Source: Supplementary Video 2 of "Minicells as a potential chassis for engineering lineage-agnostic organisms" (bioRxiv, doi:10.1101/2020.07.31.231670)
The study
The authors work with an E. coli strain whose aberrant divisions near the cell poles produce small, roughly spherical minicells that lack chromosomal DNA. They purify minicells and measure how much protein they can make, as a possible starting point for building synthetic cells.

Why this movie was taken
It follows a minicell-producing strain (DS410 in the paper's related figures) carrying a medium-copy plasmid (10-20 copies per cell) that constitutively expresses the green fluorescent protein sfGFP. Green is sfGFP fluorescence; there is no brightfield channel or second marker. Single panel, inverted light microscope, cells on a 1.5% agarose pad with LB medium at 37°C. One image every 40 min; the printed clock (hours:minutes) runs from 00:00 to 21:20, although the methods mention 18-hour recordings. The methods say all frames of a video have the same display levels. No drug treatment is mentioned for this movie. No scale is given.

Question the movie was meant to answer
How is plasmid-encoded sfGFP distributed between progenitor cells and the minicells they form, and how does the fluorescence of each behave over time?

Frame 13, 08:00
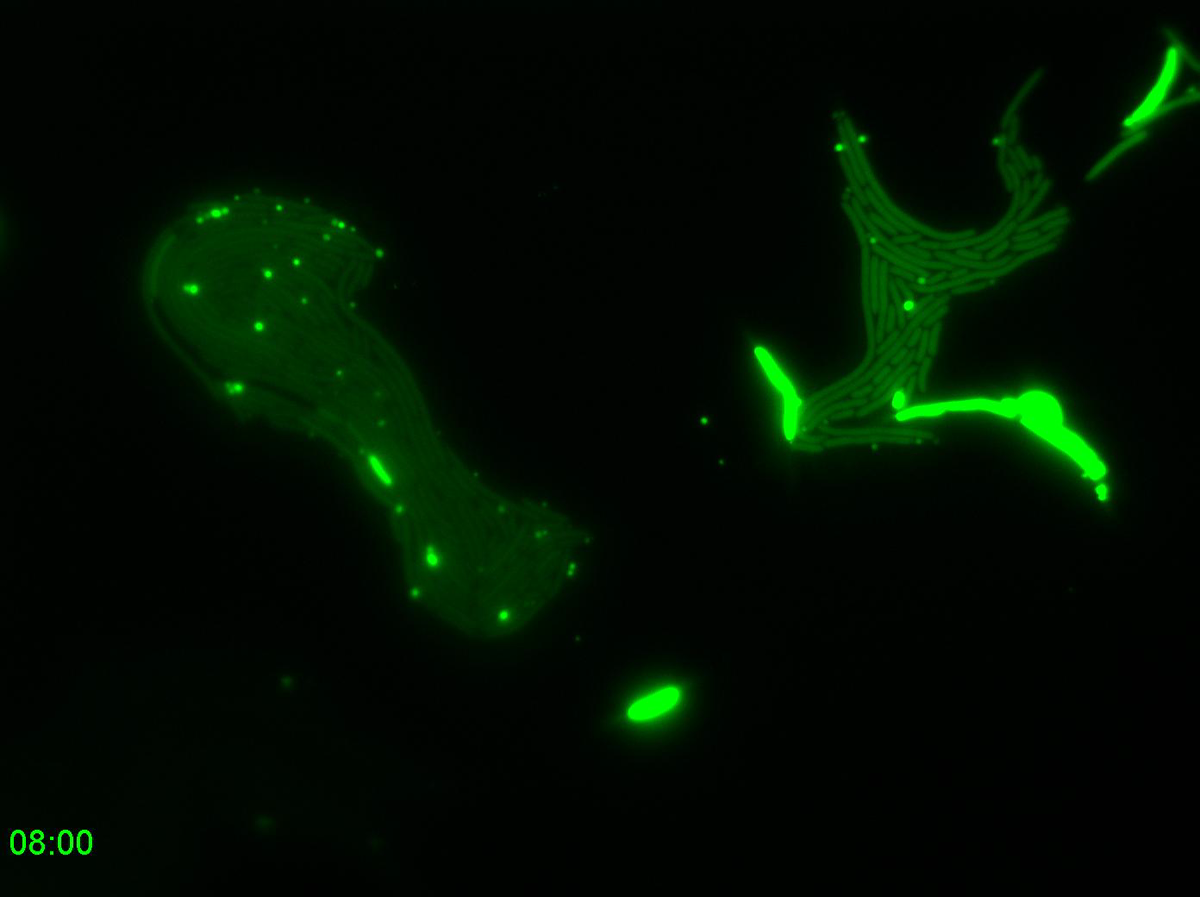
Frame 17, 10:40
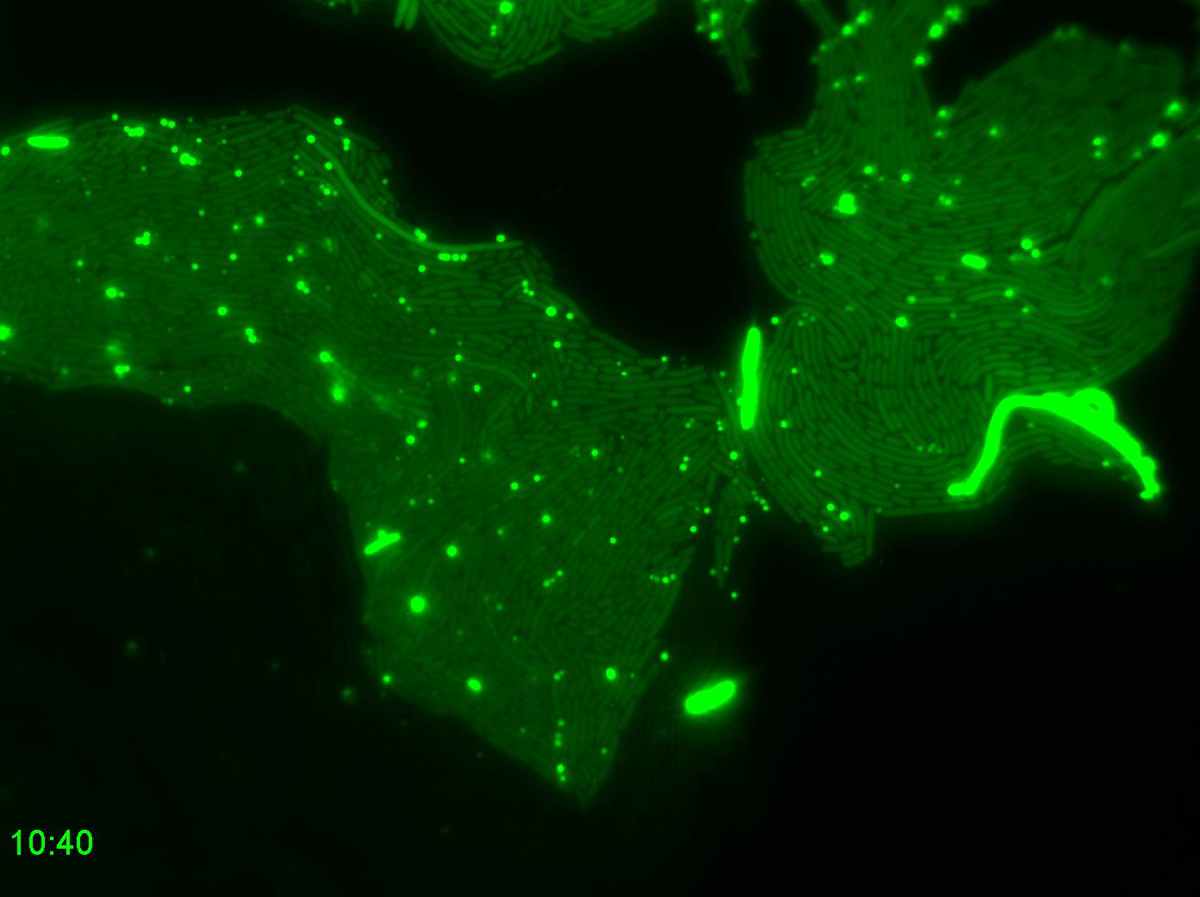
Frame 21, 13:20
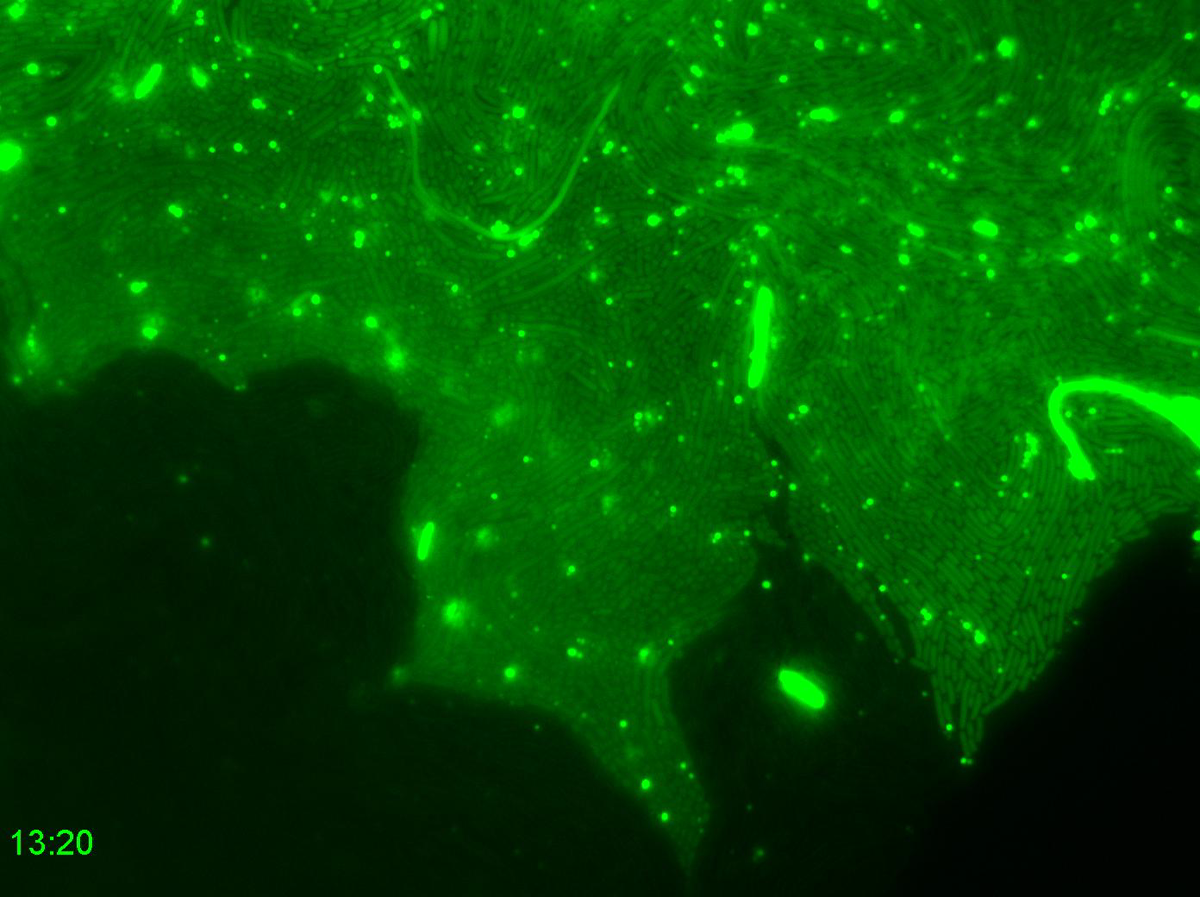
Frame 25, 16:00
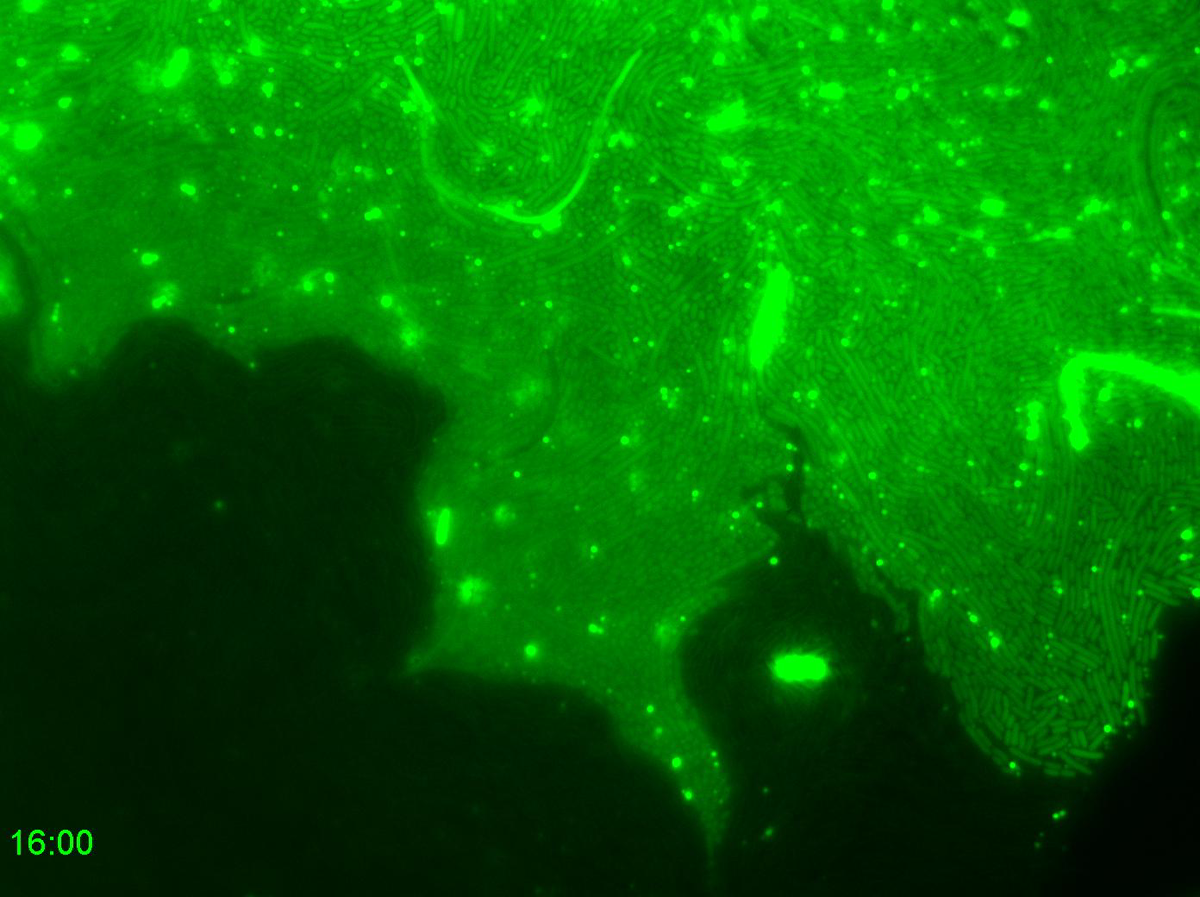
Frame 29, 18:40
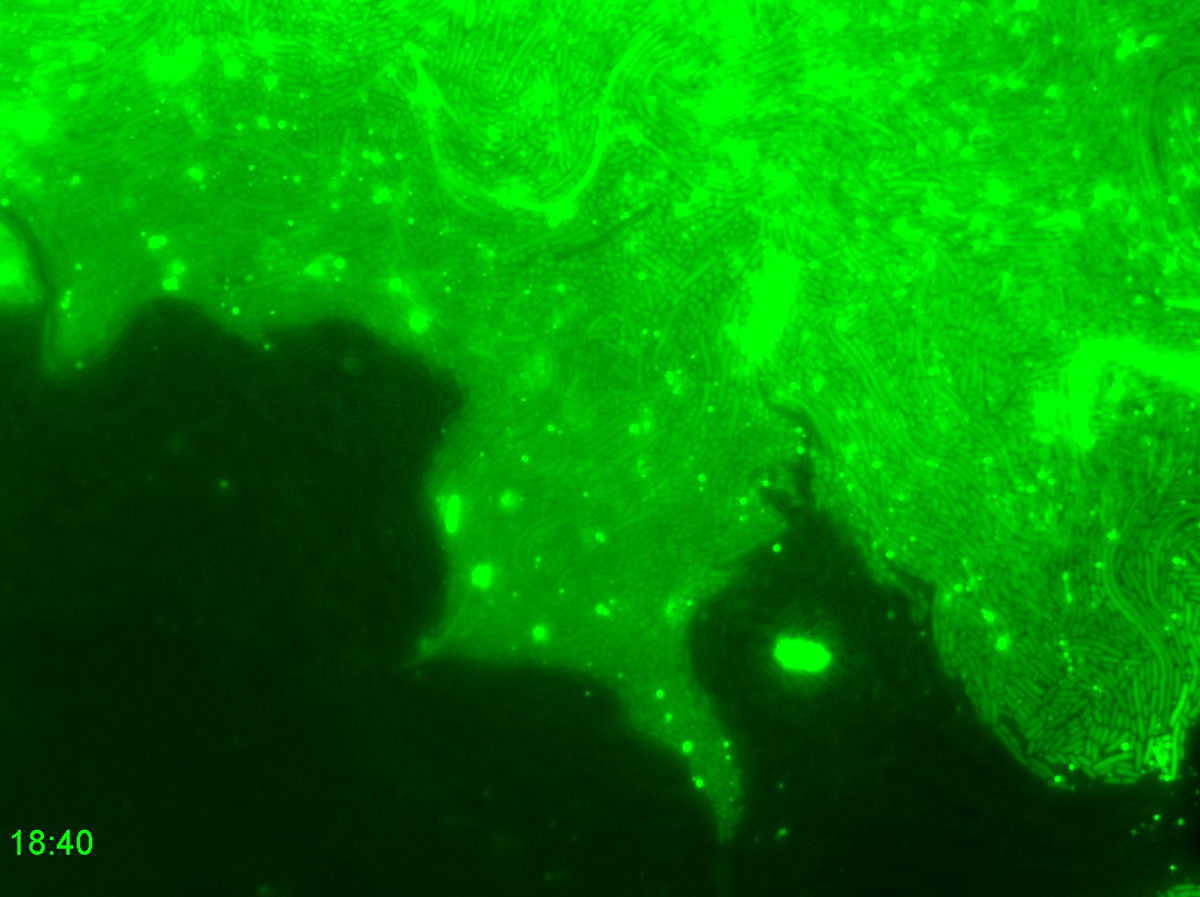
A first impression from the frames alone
A nearly nonfluorescent lineage contains sparse spots brighter than its own rods. Seen: as the nearly dark rods fill the area, isolated weak spots appear among them, about one at frame 12 and several by frames 16 to 18, moving with the sheet. Those that remain in focus barely brighten later. If the rods lack plasmid, spots with sfGFP need another source. Inference: minicells may have carried away the last plasmids or old sfGFP, so minicell release itself could be a route by which progenitors become plasmid-free. Alternatives are minicells swept in from elsewhere, debris, or a plasmid-bearing lineage with very low expression whose minicells concentrate the product.

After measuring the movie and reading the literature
Rare glowing minicells inside a nearly dark colony
In one colony whose ordinary cells barely glow, a few small round bodies, probably minicells, shine; five of the six followed by hand became several times brighter over hours, suggesting that they hold working plasmid, but most faint spots did not brighten and the movie cannot show how the difference arose.

What was not testable comes first. The founding cell of the dark colony is off-frame, there is no DNA label or wild-type control, no plasmid-loss event was seen (0), and only one such colony exists in the one fluorescence movie. An unselected tracking test also failed to support general brightening: 8 of 33 frame-to-frame links rose, 7 were flat and 18 fell, although the same linker caught a rise in only 21 of 43 founder-spot links.

The observation itself largely holds. A colony that hardly glows grows in from the lower left, its rods more than ten times dimmer above pad than the founder colony's. The source paper's Fig. 3 is the same field, and its brightfield panel shows an ordinary sheet of rods where fluorescence is nearly black. Sparse fluorescent spots lie inside it. One is clear at frame 10, two frames earlier than reported. Three (A-C) travel in or at the rim of the sheet while it is still separated from other visible fluorescent colonies, so shedding from a bright colony is unlikely for them, though not for spots first seen after contact at frame 14.

Of six spots followed by hand, chosen because they were bright, five brightened: for example B from 584 to 6402 over frames 10-15 and D from 1644 to 6204 over frames 15-19, before falling to 4050 by frame 25. One did not. A speck on the pad stayed between 676 and 869 until frame 9, then dropped as it blurred, so focus may account for part of the early rise. The first reader's "barely brighten" is thus wrong for these five and may be right for the faint majority.

In Fig. 3, four of five spots in the dark colony fall on or near small round bodies among the rods, judged by eye after aligning the panels; one has no clear match, and other round bodies show no visible GFP. These are probably minicells, most of them dark.

Mechanism is inference. The paper reports minicell intensification, translation in minicells, and maturation within about 40 minutes; rises lasting two hours or more suggest working plasmid in the brightest spots. Whether the rods lack plasmid or express it very weakly is undecided, and whether minicell release removed it is untested. Ordinary random loss would do, since no antibiotic is stated for the pad, as in other multicopy plasmids.

The nearest opened paper shows plasmids gathering at poles; others show plasmid in minicells and export of polar cargo. What remains new is one example. Loss rates in matched min-mutant and wild-type strains without selection would decide.

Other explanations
1. Uniform very low expression or low copy number, with minicells concentrating product. For: the dim founder colony shows the same pattern at a higher level; new spots keep being detected as the sheet grows. Against: dark-sheet A and B (about 10,000 and 6,300 at f15) lie above the founder spots' 75th percentile (5,896) though the rods are over 10 times dimmer; not decisive, as 34 of 184 founder spots saturate and only the brightest 2 of 18 dark spots are compared. About 40%.
2. Minicell release itself cured the lineage (first reader). Untested: 0 loss events seen. Random loss would suffice. About 10% as main cause.
3. Old sfGFP or aggregates. Fits the many faint spots that do not brighten (25 of 33 links flat or down). Against for B, C, D, F: multi-fold rise. About 15% for the bright ones.
4. Pad debris or swept-in minicells. The one measured speck does not brighten; A-C were absent at their first positions before the sheet arrived. About 10% for A-C, higher for late spots.
5. Shedding from the founder colony. Unlikely for A-C; cannot be excluded for D, F, H and other spots from f14 on.
6. Focus, compression or display artefact. Explains identical faint blocks before f9 and possibly part of the early rise of A-C; does not explain spots with matching brightfield bodies.

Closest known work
Nearest opened: PMC3902917: ColE1-type plasmids, about 17 per cell, sit in nucleoid-free poles and partition randomly; cites plasmids in minicells. Same: a way to load minicells. Differs: no dark lineage, no minicell-driven loss.
PMC6147132 (opened): delta-minC minicells captured 41 of 43 polar aggregates; says minicells harbour plasmid DNA. Differs: protein damage, not plasmid.
PMC5892112 (opened): purified minicells hold a GFP plasmid without genome, by PCR. Differs: no lineages.
PMC9632041 (opened): plasmid-free non-fluorescent variants arise rapidly by uneven segregation. Differs: no minicells.
PMC9720003, PMC3061898 (listing only): multicopy plasmid segregational instability.
Source preprint: minicell intensification.
Left as new: one example of rare fluorescent minicell-like spots in a colony whose rods are nearly dark. Searches found no measurement of curing by minicell release, within open papers only.

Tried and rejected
Spot detection before frame 9: most hits were compression blocks with identical values (188) and were dropped. Spot density per area against time, to separate one-time loss from continuing production: rises from about 4 to 20-40 per 100,000 px at a low threshold, but mask, focus, haze and founder contact change; inconclusive. Comparing spot brightness between colonies: limited by saturation. Unselected linking of all spots: 8 of 33 up, against a general brightening claim; founder control 21 of 43 up, so the linker is poor. Tracing spots to a birth division: impossible at 40-min spacing with an off-frame start. Beyond frame 25: haze. My earlier statement that only a few faint spots look static was too strong and is withdrawn.

